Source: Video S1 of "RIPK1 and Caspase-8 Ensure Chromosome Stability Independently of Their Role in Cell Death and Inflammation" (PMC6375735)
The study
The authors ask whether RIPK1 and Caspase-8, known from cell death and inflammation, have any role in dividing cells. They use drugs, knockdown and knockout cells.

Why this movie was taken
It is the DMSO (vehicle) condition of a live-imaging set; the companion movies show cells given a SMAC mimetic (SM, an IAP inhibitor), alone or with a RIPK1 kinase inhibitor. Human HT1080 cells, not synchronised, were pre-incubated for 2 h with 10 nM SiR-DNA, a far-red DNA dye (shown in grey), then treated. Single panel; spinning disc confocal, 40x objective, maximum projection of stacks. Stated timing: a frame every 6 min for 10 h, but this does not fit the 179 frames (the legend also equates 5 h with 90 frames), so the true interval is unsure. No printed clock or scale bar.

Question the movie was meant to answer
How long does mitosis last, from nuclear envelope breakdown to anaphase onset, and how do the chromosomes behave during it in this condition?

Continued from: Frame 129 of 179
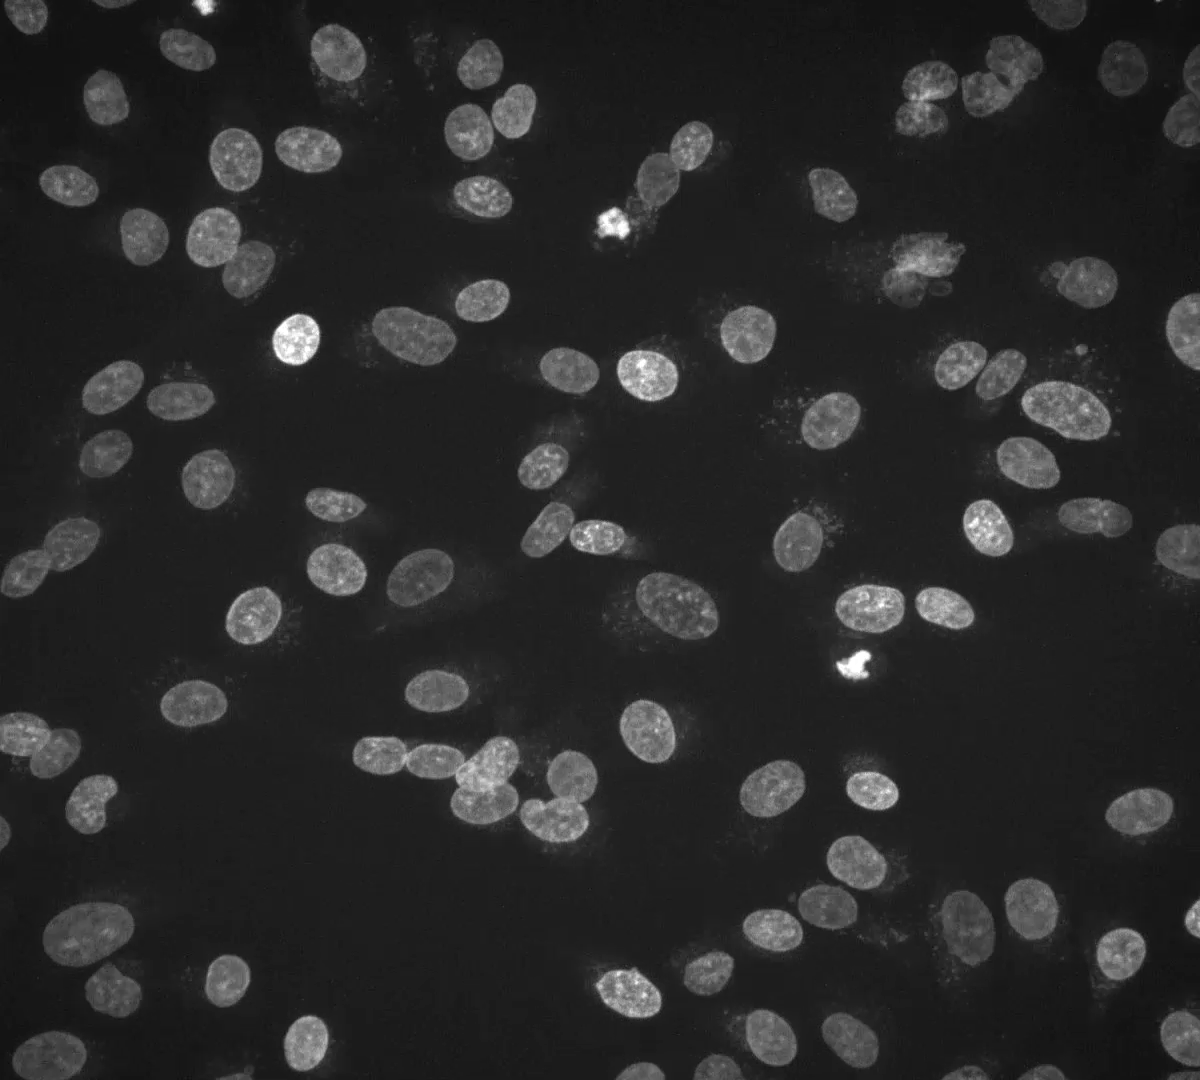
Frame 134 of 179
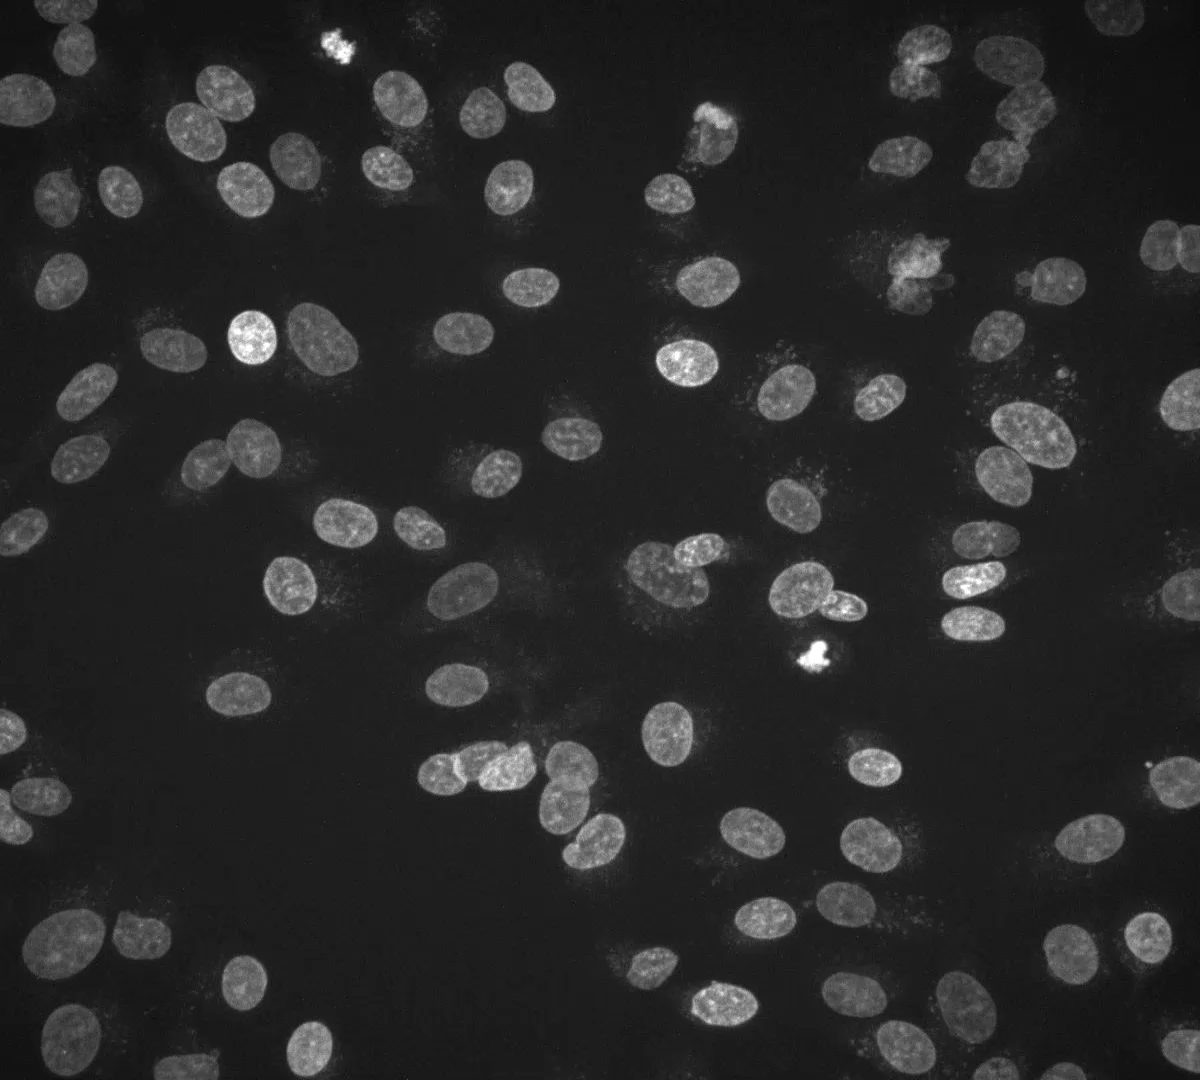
The upper compact clump, dense since it came into view, is now losing its compaction. It met a dim nucleus by frame 131, lay against it at 132, then became less bright and smoother at 133 and a broad, ragged cap at 134. Its chromatin is probably decondensing as an arrested cell leaves mitosis without segregating, called slippage: in other cells cyclin B1 is slowly destroyed even though the checkpoint is unsatisfied (PMC3006339). Overlap with the dim nucleus could also soften its appearance, and engulfment of dead DNA is possible; a rounded nucleus forming alone would support slippage.

Another cell entered from the upper edge already in mitosis. Its chromosomes are a ragged mass at 130 and an edge-on plate with projecting arms at 132–134, so it is in metaphase and has not yet made two sets.

A small, bright-spotted nucleus emerged from under a larger one at 132, with no sign of damage from the overlap.

The lumpy upper-right pair moved apart, exposing a thin DNA bridge between them, which confirms that these nuclei are tethered. The unevenly divided mass remains lobed.

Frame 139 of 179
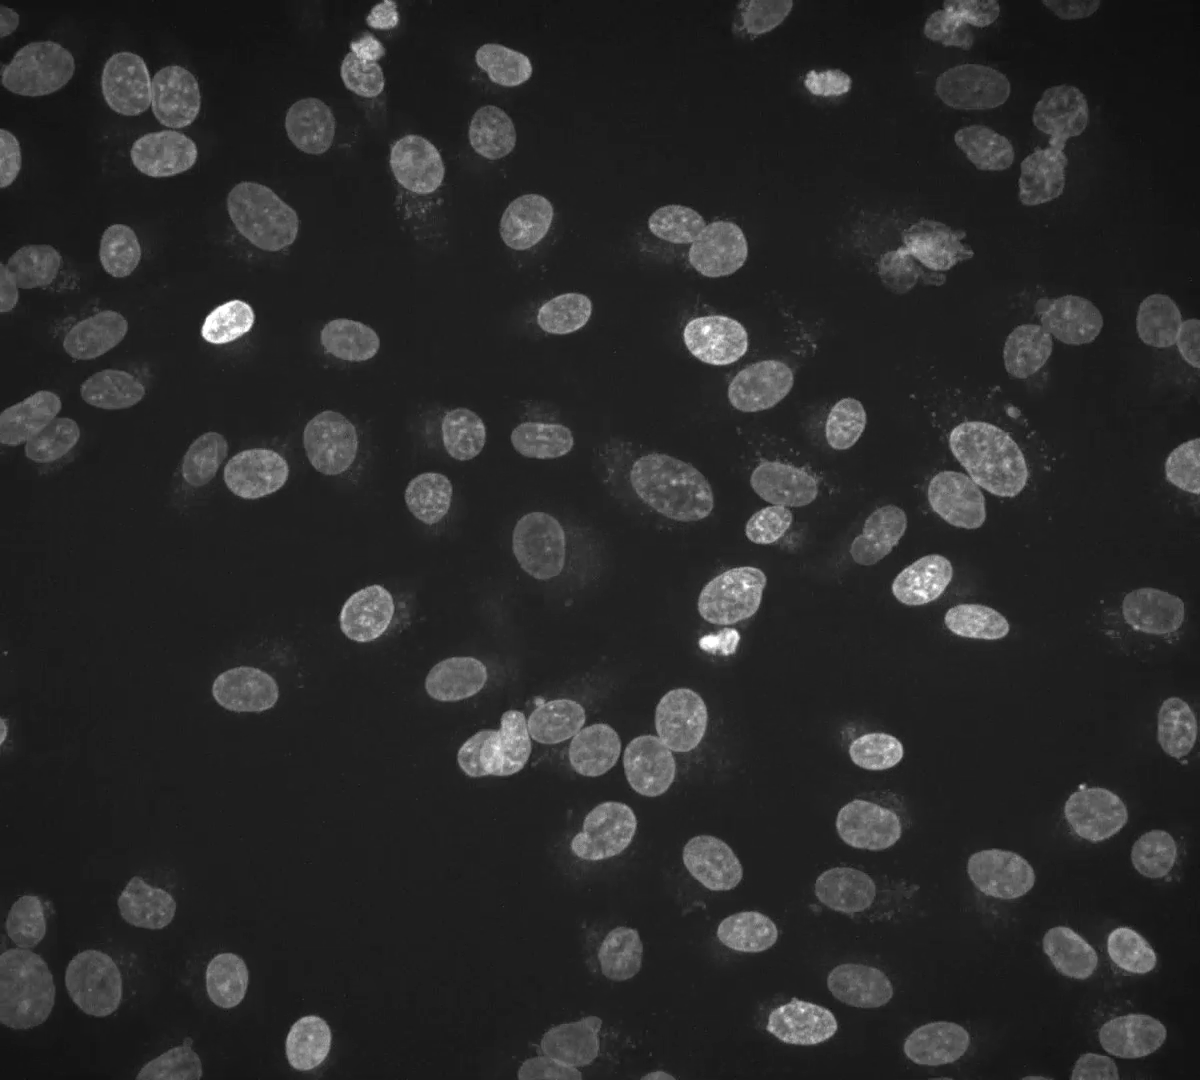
At least one cell passed the checkpoint and segregated. The plate near the upper edge parted into two small, dense chromatin sets at frame 135. They came close together at 136, were distinct again from 137, and by 139 were larger and less bright, as expected when falling CDK1 activity lets chromosomes decondense. Because it entered from off-field, its mitotic duration cannot be measured.

The other upper clump continues to loosen without making two sets. By 135 it lay clear of the dim nucleus, larger and less bright than at 132, with a mottled texture, so overlap alone does not explain the change at 133–134. It kept dimming through 139 as one oblong body. Mitotic slippage after more than 50 frames of arrest is therefore the best reading, and engulfment by that neighbour is unlikely because the two cells have moved apart.

The lower clump stays dense and lobed beside its neighbour. The upper-right pair remains bridged, and the unevenly divided mass remains lobed.

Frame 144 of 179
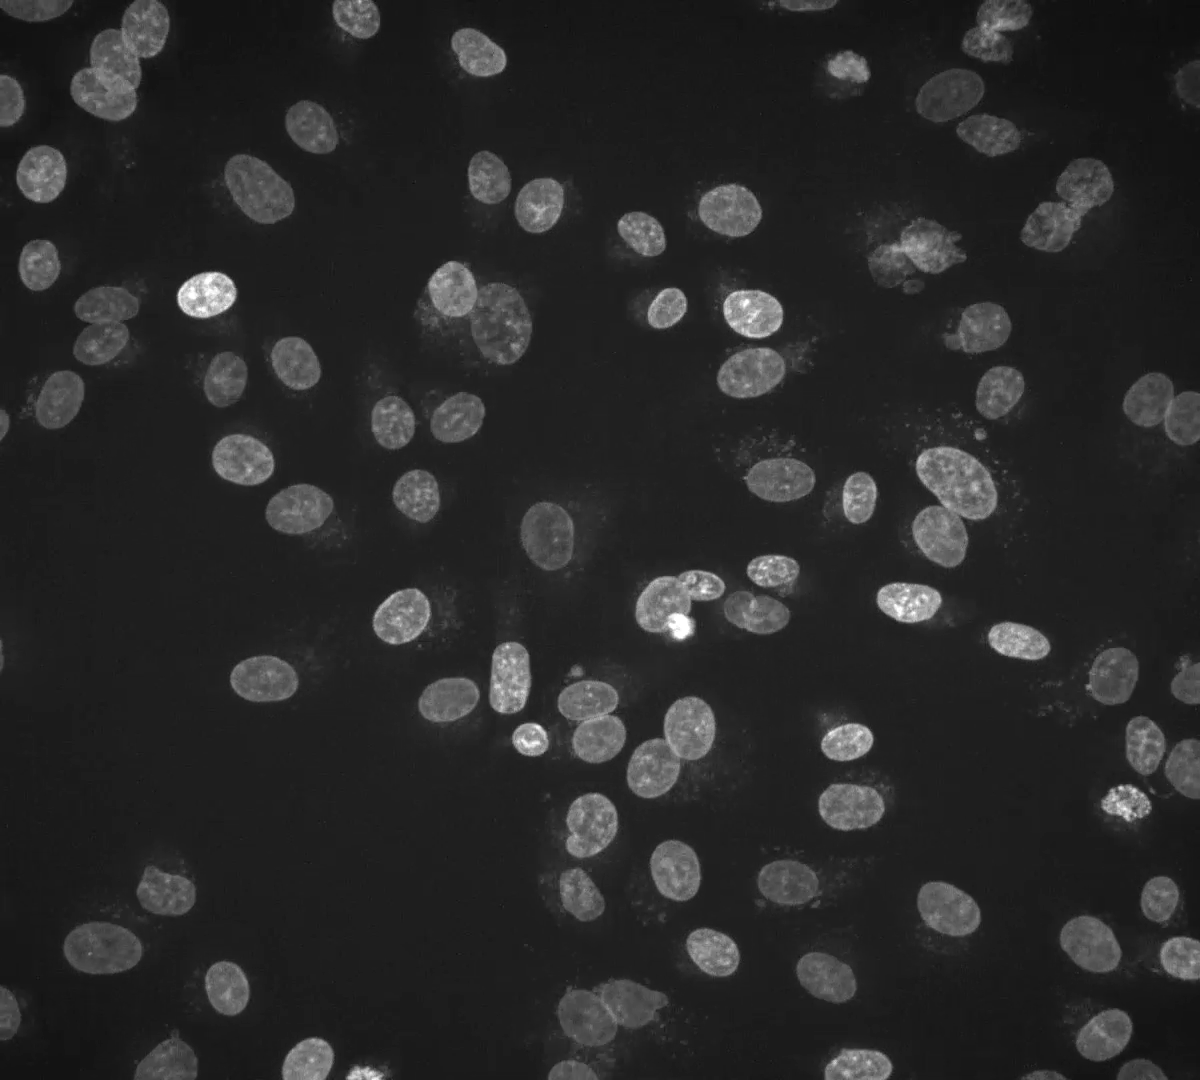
Another cell has entered mitosis on film. Near the lower right, a nucleus with a small bright spot by its rim became indented by frame 141 and more strongly edged at 142–143. By 144 it was a cluster of separate condensed chromosomes with no plate. Chromatin probably condensed against the envelope before CDK1-driven breakdown, at about 144; this cell is entering prometaphase, and its chromosome capture can be timed from here. A spiky, bright chromatin mass at the lower edge is probably a second mitosis, but is cut off.

The new upper daughters left the field, so their recovery cannot be followed. In the crowded lower-central group, one nucleus shrank into a teardrop at 142–143, then a small, bright-rimmed sphere. Compression by its neighbour or early apoptosis could explain this; further collapse would favour death.

The bridged pair and the lobed mass remain unresolved. The upper clump has dimmed by roughly another quarter since 139 and still forms one body, continuing its probable exit from mitosis. The central clump, earlier the lower one, remains dense nearly 50 frames after it condensed, now lying partly over a nucleus.

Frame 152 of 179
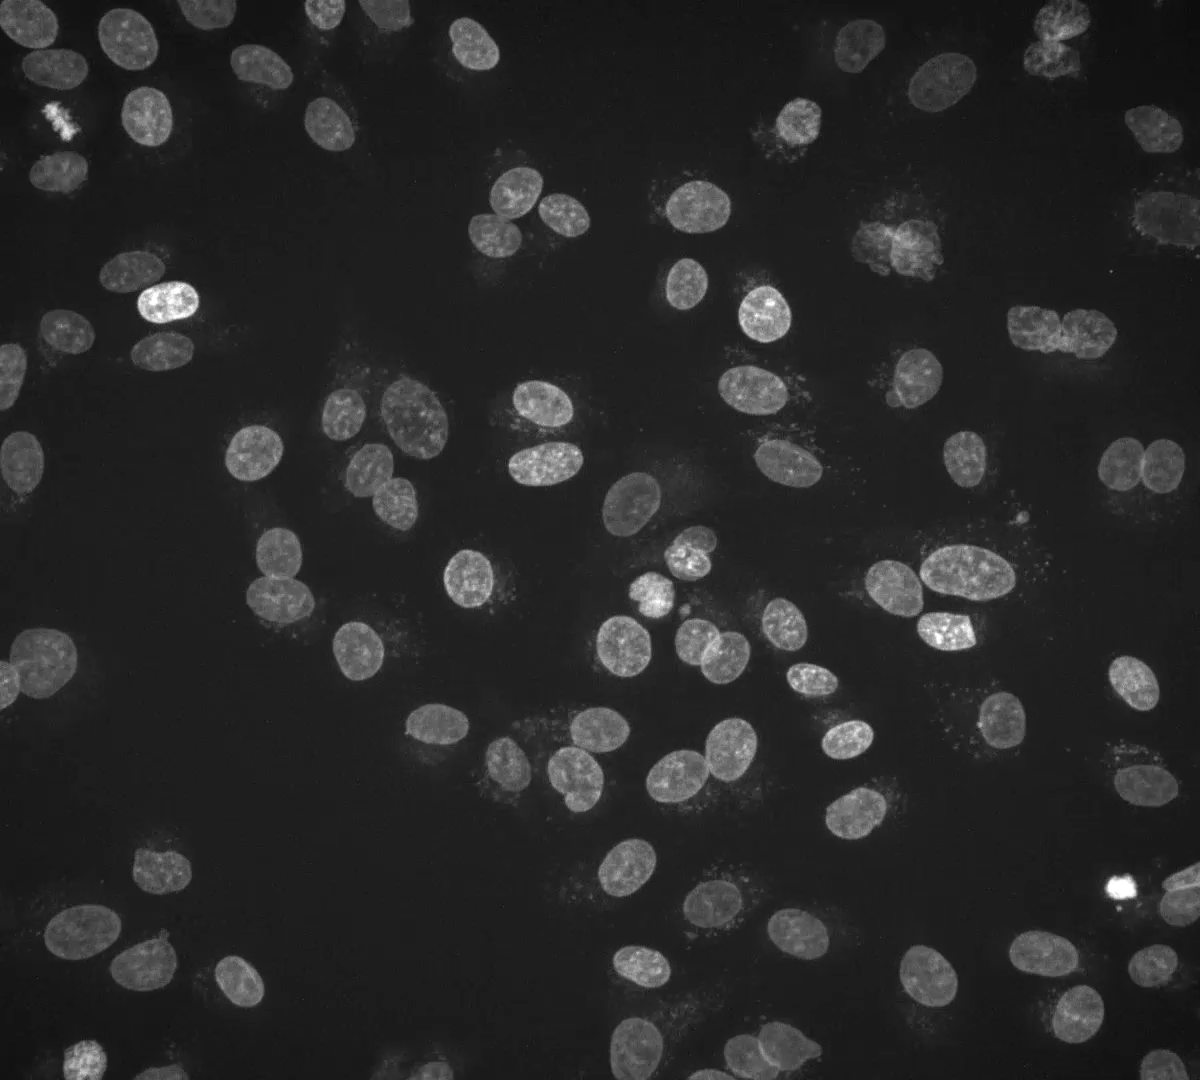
Both long-arrested cells are now leaving mitosis without having segregated. The upper one spread into a rounded, dimmer nucleus by frames 148–152, with no overlapping neighbour, which supports mitotic slippage. The central clump loosened over a neighbouring nucleus from 145 and emerged at 149–150 as one large, lobed, grainy nucleus. After about 48 condensed frames it has nearly the DNA signal its nucleus had before condensing, so no chromatin was visibly lost. Re-expansion with DNA retained argues strongly that it had been arrested in mitosis and not dying.

Other mitoses are also under way. The lower-edge cell had parted into two sets by 146, which were looser daughters by 151, before leaving view. At the upper left, a nucleus sharply rimmed at 148 showed condensed chromosomes at 149–150 and an edge-on plate now, so capture was quick. The lower-right cell became plate-like by 146–149, then a tight, very bright mass, still unsegregated about eight frames after breakdown; it may be in metaphase or dying.

The small bright-rimmed sphere re-expanded by 145 into an ordinary spotted nucleus, ruling against early apoptosis, and came to rest against a neighbouring nucleus.

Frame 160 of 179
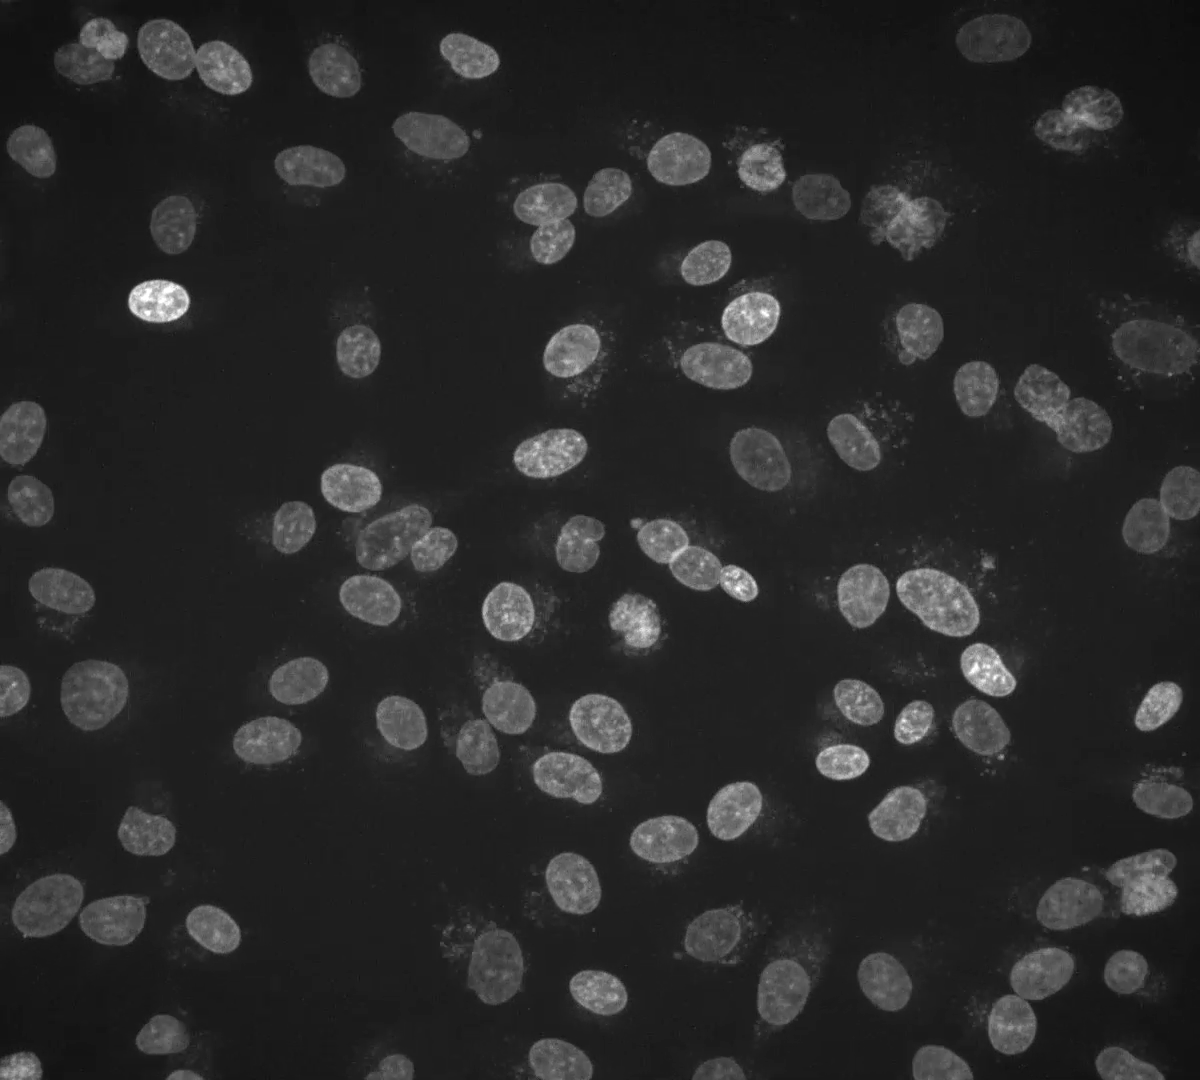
The newest mitoses both left M phase, but only one visibly segregated. The upper-left cell kept its plate through frame 155 and had two compact sets by 156, so breakdown to anaphase took about six or seven frames, as in the early divisions. The sisters came together again by 157, when one mass had the area of both sets. They now form a lobed, decondensing body over a neighbour, so both daughters are probably still present.

The lower-right cell, which I thought might be dying, stayed as one dense mass through 153, then loosened from 154–155 and is now a broad, grainy nucleus against its neighbour. Such loosening means mitotic exit. At 156 the single mass carried almost the DNA signal of the nucleus just before breakdown, where a daughter should carry about half. It therefore probably left mitosis without parting its sisters. At about ten frames after breakdown this is early for slippage; tangled sisters that could not be pulled apart would fit better.

The central clump keeps spreading into a mottled, ragged-edged nucleus, which strengthens mitotic exit over pyknosis. The probable slippage nucleus remains bright and indented. The older bridged pair and petal-lobed mass twist and shift without rounding, and no new cell entered mitosis.

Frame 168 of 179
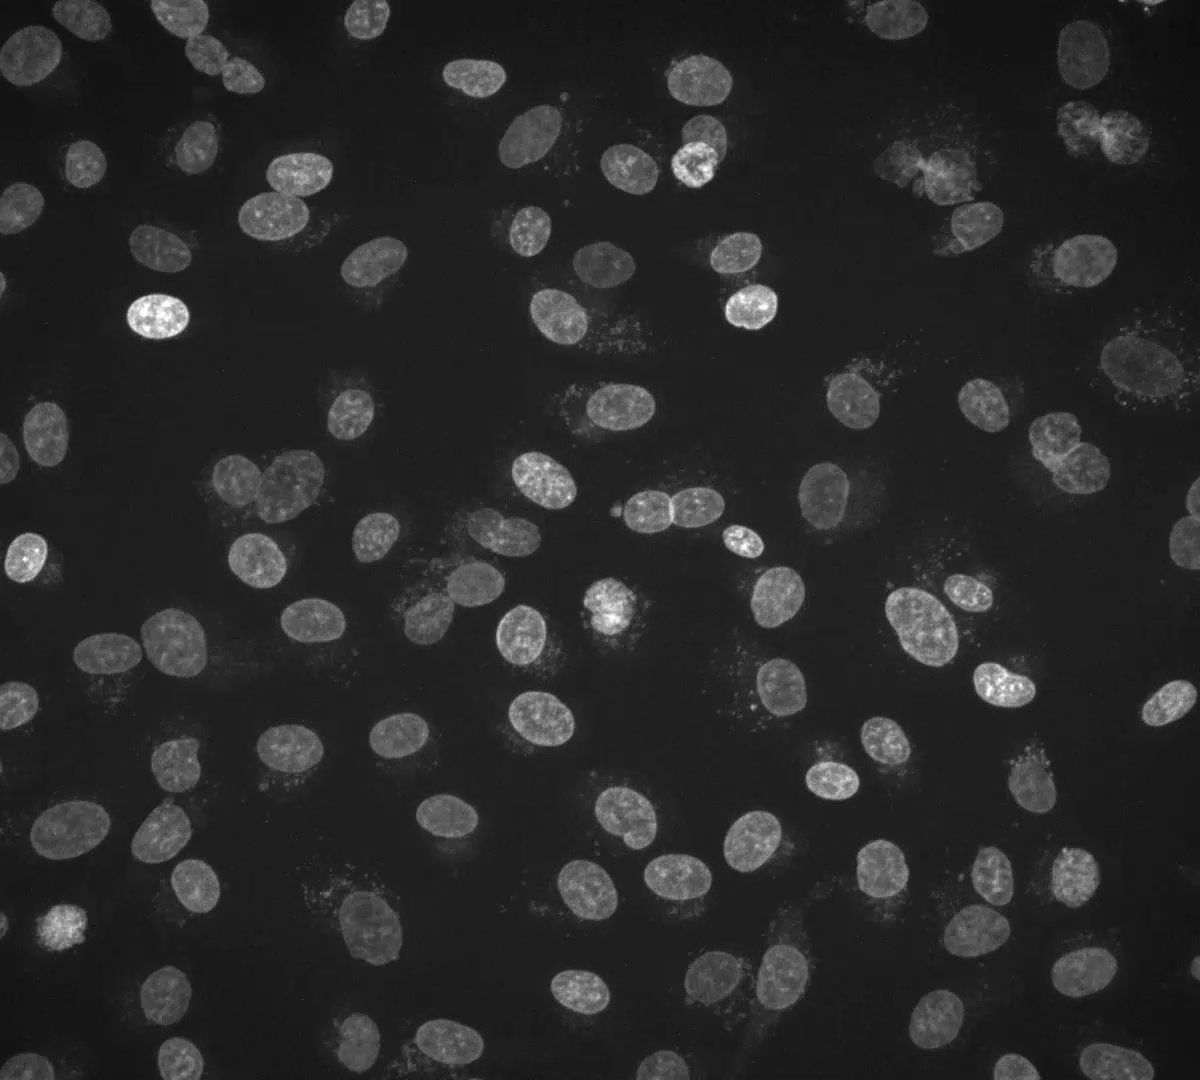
The cells finishing earlier mitoses are rebuilding nuclei with mixed success, and no intact nucleus visibly entered mitosis. The upper-left sisters, overlapping until recently, resolved by frame 164 into two small nuclei, now touching and evenly decondensed, so this division was normal. The lower-right cell separated from its neighbour by 163 and became one grainy oval with no sister beside it. Its total DNA signal stays close to that of the nucleus before breakdown, which favours mitotic exit without segregation and probably a tetraploid nucleus.

The central clump stays bright and deeply cleft without rounding, while the probable slippage nucleus looks ring-like, with a dark centre. Envelopes re-forming around unseparated chromosomes could leave such shapes, but early death remains possible. A similar bright, ragged mass entered at the lower left by 165; its grainy texture suggests a cell leaving mitosis, but it could be in prometaphase or dying.

The petal-lobed mass and the bridged upper pair opened by 168 into two lobes that still meet at a narrow waist, suggesting that cell movement pulls on tethered nuclei without freeing them. The other bridged pair, at the right, also stays joined.

